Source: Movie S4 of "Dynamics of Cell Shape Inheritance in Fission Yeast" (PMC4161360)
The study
The authors follow the rod-shaped fission yeast Schizosaccharomyces pombe over several generations, using gene-deletion mutants chosen because their cells often fail to grow axially straight. Cells are scored as straight or curved from a circle drawn through the two cell ends and the cell middle, after birth and before septation.

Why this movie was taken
It is the example lineage for pom1Δ, which lacks the DYRK-family kinase Pom1; the caption describes it as the lineage of a single cell. Cells were attached to a lectin-coated glass-bottom dish under rich-medium (YES) agar, so that they grow as a flat monolayer, and imaged at 30°C. Single panel, transmitted light, greyscale, with no fluorescent marker. Each frame is a maximum-intensity projection of the middle 2 µm of a 6 µm z-stack (0.5 µm steps), after image registration. There are 42 frames, one every 10 min, with a printed clock from 0 to 410 min. Scale bar 10 µm.

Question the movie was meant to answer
What shapes do the cells of this lineage have as they grow and divide, and how do the shapes of daughters compare with those of their mothers?

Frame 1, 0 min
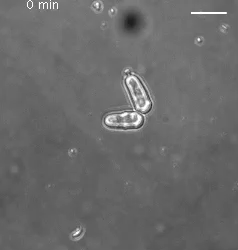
Fission yeast is a walled rod that lengthens by inserting membrane and wall at its ends, then septates across the middle. Microtubules carry Tea1 and Tea4 to the cell tips, where they recruit the kinase Pom1. From other work, Pom1 helps start growth at the second, newly made end after division. Its tip-enriched gradient also keeps Mid1 and Cdr2 away from the ends, which centres the septum and restrains early mitosis. Cells lacking it therefore tend to grow from one end, misplace septa, divide short, and bend or branch. This lineage tests whether a daughter's shape follows its mother's, or whether each cell's own growth can change it.

The lineage now stands at two separate cells, each about 10–11 µm long, touching at one end and splayed like a hinge. They are probably sisters that swung apart after septum cleavage, though that division precedes the movie. Neither shows a clear septum, but transmitted light does not show nuclei, so interphase and mitosis cannot be told apart. Both axes are close to straight, but the outlines differ: the upper cell tapers toward its free end, while the lower has small shoulders on both sides near mid-length, possibly scars of an earlier division. One frame cannot tell which ends are growing.

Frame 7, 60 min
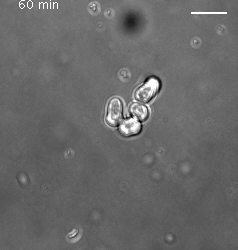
Both cells finish division, and each places its septum off-centre, so two similar rods yield four unequal daughters. In the upper cell a septum appears by 10 min, nearer the end touching its sister, and the halves are parting by 30 min. So early a septum means this cell was probably already in mitosis at 0 min. The lower cell follows about 20 min later, with a septum at 30 min, again toward the contact end, and separation by 50 min.

Neither mother lengthens clearly before septating, at roughly 10–11 µm. Published mean division lengths are 13.9 µm for wild type and 11.6 µm for pom1Δ [PMC4618306]. Without Pom1, Mid1 is known to spread over the non-growing end, pulling the division site that way; if the contact ends are the non-growing new ends, this fits.

The outer daughters stay elongated, while the inner ones are stubby, one almost round. Turgor probably bulges the new ends as septum and side wall are digested, and uneven rupture would explain the hinge-like swing of the lower pair.

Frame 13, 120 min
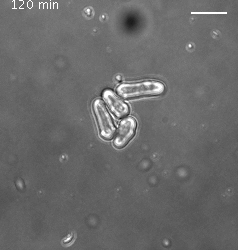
All four daughters are in their growth phase, adding wall and lengthening without dividing. The largest jump, at 60–70 min, is partly tilted cells lying flat, so the "almost round" inner daughter was partly a foreshortened view; at 70 min it is a short oval. From then on each cell gains roughly 3 µm. The outer pair reach about 13.5 and 12 µm and the inner pair about 10 µm, so the off-centre divisions' size difference persists.

Three cells now have a broad end and a narrower one, as expected if growth is mainly at one tip, with normal-width wall extending from a swollen base. The inner pair keep broad ends where they touch and extend away from each other, one squeezing between its neighbours. They may be growing from their new ends, but their rotation makes that uncertain.

The longest cell barely lengthens after 100 min, possibly nearing mitosis, when fission yeast pause growth; no septum is clear. Axes remain nearly straight, despite a shoulder on the lower inner cell.

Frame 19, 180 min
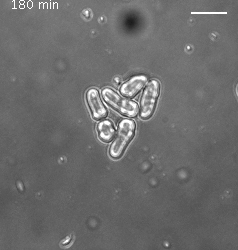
The two larger cells divide while their shorter relatives keep growing, as expected if size still gates mitosis without Pom1. The longest cell shows a septum at 130 min, confirming that its earlier pause preceded mitosis, and splits by 150 min. Its neighbour septates at about 140 min and splits by 160 min.

Both septa lie toward the end apparently made at the last division, slightly off-centre in the first cell but only about a third of the way along the second. This again fits Mid1 spreading over a poorly growing end. The strongly offset septum leaves a stubby, knobbly daughter about 6 µm long beside a straight sister of nearly 9 µm, so the division site itself creates the shape difference between sisters. The first pair hinges apart, its outer daughter swinging until about 170 min.

The undivided cells lengthen from 10 to 12 µm, one keeping its shoulder. Transverse bands in both at 180 min may be early septa, but a recently born cell has similar bands, so this is uncertain.

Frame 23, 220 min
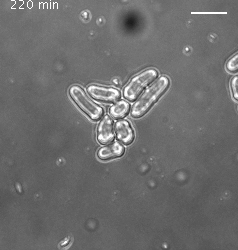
The two inner cells complete their delayed divisions, bringing the lineage to eight. The bands seen at 180 min marked the division sites, where septa sharpen by 190–200 min, and both pairs have split by 210 min. One mother yields a straight rod of about 9 µm and a stubby daughter of about 6 µm, though tilt may shorten the latter. The other septates close to its middle and yields two short daughters of about 7 µm, one a shouldered oval, the other broad at its septation end, so loss of Pom1 does not displace every septum. The mother's shoulder seems to pass mainly to one daughter.

The four earlier daughters keep growing. The straight rod reaches about 12 µm and stays straight, while its knobbly sister reaches about 8 µm and becomes pear-shaped, sending a tapered tip between its neighbours. That tip is at the end facing its sister, so the stub is probably being remodelled by growth from its new end, with the end inherited from its mother left broad.

The largest cells push against each other until one tip rides over its sister. They drop flat side by side by 210 min, so part of their apparent lengthening, to roughly 11 and 13.5 µm, is lost tilt. Neither shows a clear septum.

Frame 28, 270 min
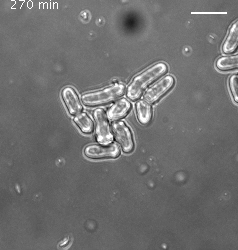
The two longest cells divide, bringing the lineage to ten, while the others rebuild rod shape by growing mainly at one end. The straight outer rod, about 12 µm long, forms a septum at 250–260 min and has split by 270 min into daughters of roughly 8 and 6.5 µm. Its septum again lies toward the end probably made at its last division. The longest cell septates by 260 min, only modestly off-centre, giving daughters of about 10 and 7 µm. The shorter one has swung sharply by 270 min, so the last wall connection probably ruptured unevenly. Both mothers were straight and so are their daughters, but the daughters inherit unequal lengths.

The undivided partner of the longest cell reaches about 14 µm without a clear septum, so division length varies in this lineage. The pear-shaped cell's tapered tip has become blunt as the cell lengthens to about 10 µm, leaving its broad base as a knob. The lowest cell likewise extends from its free, older end, keeping its septation end broad. The shouldered oval elongates with a slight bend, so not every stub straightens fully.

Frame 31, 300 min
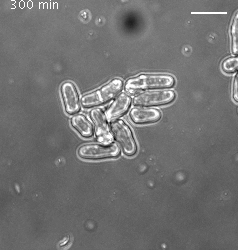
Two more cells enter division while their relatives keep elongating. The rod beside the outer pair, already 12–13 µm long, shows wall spots on opposite sides at 290 min that join into a full septum by 300 min, as expected when septum wall is built inward behind a closing actomyosin ring. The septum sits about 40% of the way along, nearer the narrower end, so the daughters should again be unequal. The previously undivided 14 µm cell barely lengthens and by 300 min has a wall-to-wall transverse band about 40% of the way from its inner end, probably its delayed septum. Neither has split, so ten cells remain.

The lowest cell extends its free end by nearly 2 µm while its broad septation end stays put, again favouring one-ended growth. The shouldered oval reaches about 11 µm but remains bent. The short daughter born by 270 min swings round to lie parallel to its sister and becomes a rod of about 9 µm, though lost tilt may add to that length. Its septation end is not evenly domed: one corner lies less than 2 µm from the tip, so growth from this end would start off its axis.

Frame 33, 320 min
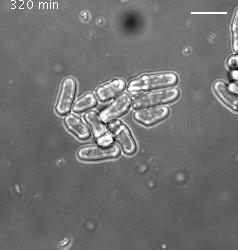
One cell finishes dividing and two more move toward division, again with unequal partition, while a short cell becomes strongly angular as it grows. The septated rod beside the outer pair splits by 310 min into roughly 6.5 and 8.5 µm daughters, making eleven cells. The bent cell forms a septum about a third of the way from its inner end, first a band at 310 min and sharp by 320 min. A straight boundary now crosses the formerly pear-shaped cell at its knob, probably another septum that would pass most of the old stub to one small daughter.

In the angular cell, the corner at the septation end moves toward mid-cell. The wall between corner and inner tip lengthens from about 1.7 to 3.7 µm in 20 min, while the part beyond the corner stays at 7–8 µm. New-end growth aimed away from the old axis therefore explains the bend better than a side bulge of the kind that starts a branch, though slight rolling may exaggerate it.

The 14 µm cell's band persists unchanged with no cleft. Its inner part is overlapped, so a finished separation could be hidden. The lowest cell's growth has nearly stalled at about 13 µm, perhaps before mitosis.

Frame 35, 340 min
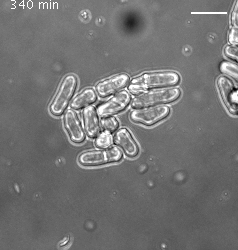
Two cells complete strongly unequal divisions, making thirteen, as the lowest cell septates and the rest keep growing. The formerly pear-shaped cell separates at its knob by 330 min, confirming that boundary as a septum: a rod of about 8 µm leaves behind a bright stub about 5 µm across. The bent cell splits by 340 min into a rod of about 8 µm and a nearly round daughter of about 4.5 µm. Splitting at the knob or bend leaves the longer daughters straighter than their mothers, although tilt may exaggerate how stubby the small ones look.

The lowest cell's stall did precede division. Its septum, visible at 330 min, lies about 37% from the broad, poorly growing end, again consistent with Mid1 spreading there.

The 14 µm cell's band is sharper by 340 min, so it is probably a slow or tilted septum after all. The angular cell keeps its corner without forming a branch, while its inner end extends by about 1 µm. Tip growth is therefore leaving the corner behind rather than erasing it.

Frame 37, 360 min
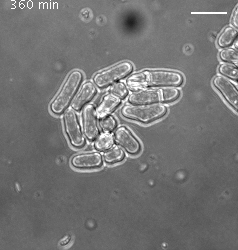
Two more cells complete unequal divisions, bringing the lineage to fifteen, and a third builds its septum. The lowest cell splits by 350 min into a straight rod of about 8 µm and a knobby daughter of about 5.5 µm that keeps the broad end. In the middle of the group, a cell with spots on opposite walls at 340 min has a full septum by 350 and has separated by 360, leaving daughters of about 5 and 7 µm. The angular cell's sister, about 14 µm long, septates roughly 37% from its free end.

The angular cell lengthens by about 1.5 µm, and the gain is on the inner side of its corner, which reaches about 6.5 µm while the outer side stays near 7 µm. It is thus still growing only from its new end, and the corner persists without branching. The two stubs born by 340 min barely enlarge, probably slow to resume growth, though tilt could hide extension.

The other 14 µm cell still shows its band, with no clear cleft. It is either separating slowly or has already split, with a tilted short daughter hiding the gap.

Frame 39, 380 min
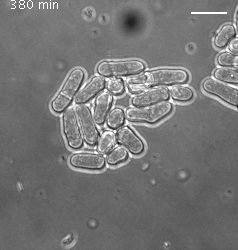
The lineage releases at least one more unequal pair, while the outermost rod enters division. The angular cell's sister has separated by 370 min into a roughly 10 µm rod and a 6 µm oval, making sixteen cells. The outer rod, stalled at about 13 µm, shows no clear septum at 370 min but has a sharp one by 380, about 37% from one end. This fits growth pausing before mitosis, with division-site positioning again poorly restrained.

The 14 µm cell probably divided earlier. The part outside its band extends by about 1.4 µm, to 10.6 µm, after staying near 9 µm from 320 to 360 min, as if a separated daughter has resumed growth. A rounded inner end now faces the band, and its short sister appears tilted or overlapping, which would make seventeen cells.

Several recently born daughters lengthen. The bright central cell becomes a clear rod of about 9 µm, but its changed contrast and rotation suggest it is also settling flat, so not all of this is growth. The angular cell stays at about 13.5 µm, probably pausing before division. Its corner looks blunter, yet both sides follow a bend, so it remains curved; slight rolling could contribute.

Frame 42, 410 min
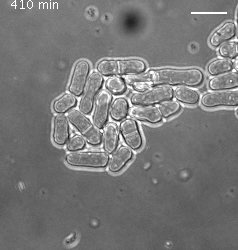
A wave of division takes the probable count to twenty, with three more cells septated. The outer rod releases daughters of about 9.5 and 6 µm by 400 min. Its neighbour goes from no clear septum at 380 min to a sharp one at 390 and separation by 400, leaving about 8 and 4.5 µm. The angular cell has a faint line at 390 min and a full septum at 400, about 40% from its old end and just beyond its corner, and splits by 410. The inner daughter keeps the corner as a slight bulge beside its newest end, and both daughters are straighter than their mother. Bends can therefore be lost by partition as well as by tip growth.

Septum position still varies: two new septa lie about 40% along their cells, whereas a cell only about 9 µm long, barely longer than at its birth by 340 min, septates almost centrally. Such an early division fits weak restraint of mitosis without Pom1.

The long cell beside the old band extends its free end by about 3 µm while the band stays put, supporting an earlier division. One growing rod becomes narrow-waisted, perhaps where new growth meets inherited wall or neighbours press.

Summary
Fission yeast lengthens by adding wall at its tips and divides by a septum; Pom1 normally helps start second-end growth and keeps the division site central. Without it, two cells, probably sisters, produced about twenty in 410 min by alternating tip growth with mostly unequal partition. Both starting cells split off-centre by 50 min, giving elongated outer and stubby inner daughters. These lengthened until about 120 min; the larger two septated at 130–140 min, the smaller two by 190–200 min, making eight cells by 210 min. Divisions then lost synchrony, with about fifteen cells at 360 min and three septated at 410 min. Many septa lay 33–41% along the cell, often toward a broad, poorly growing end, consistent with Mid1 spreading there, though two were almost central. Three septa measured in the companion wild-type movie lay 47–50% along. Stubs rebuilt rod shape mainly from one end, and one short cell became angular at 310–320 min as it grew from its new end. Cell count and some early lengths are uncertain because cells tilt and overlap.

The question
Partly answered. Most cells have nearly straight axes, but their outlines include tapered, pear-shaped, shouldered and stubby forms, with few clear bends. Straight mothers usually gave straight daughters of unequal length (180, 270, 360 min). Shape was not simply copied: a knobbly stub became pear-shaped, then left its knob to one daughter (220–330 min); a shouldered oval bent, then split into a rod and a round stub (270–340 min); a short daughter of a straight mother became angular, and its own daughters were straighter (310–410 min). Inheritance is therefore partial, modified by growth and septum position. One lineage, with tilting cells and no curvature scoring, cannot give inheritance rates, and very short daughters are hard to score.

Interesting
Straightening by partition. Septa formed at the knob (320 min), near the bend (320 min) and just beyond the corner (400 min). Irregular wall or nuclear position could bias division there, or off-centre septa could coincide by chance. The pattern is clear in three cells, the cause unknown. Image Mid1, nuclei and curvature together, across many cells.

Size-dependent timing. Longer cells of the first generation septated 50–60 min before their shorter relatives, suggesting that size sensing survives without Pom1, although a cell about 9 µm long had also septated by 410 min. In other work, pom1Δ size control follows different regimes at different birth sizes [PMC6345630]. Moderate confidence. Relate birth size to division size and surface area, in pom1Δ with and without Cdr2.

Which end grows, and a corner it makes. Daughters that probably inherited their mother's poorly growing end (the pear-shaped stub, the shouldered oval and the angular cell) extended from their newly made end, whereas the lowest cell continued from its inherited tip. In the angular cell, the part inside the corner grew from about 1.7 to 6.5 µm between 300 and 360 min, while the part beyond it stayed at 7–8 µm. Its corner is therefore probably the rim of the septation end, left behind by growth aimed off-axis, rather than a stalled branch. By comparison, tea1Δ rgf1Δ cells that inherit a non-growing end often start growth on the side instead [PMC11602027]. Moderate confidence, because rolling could exaggerate the bend. Pulse-label the wall with fluorescent lectin and follow Tea1, active Cdc42 and three-dimensional outlines.

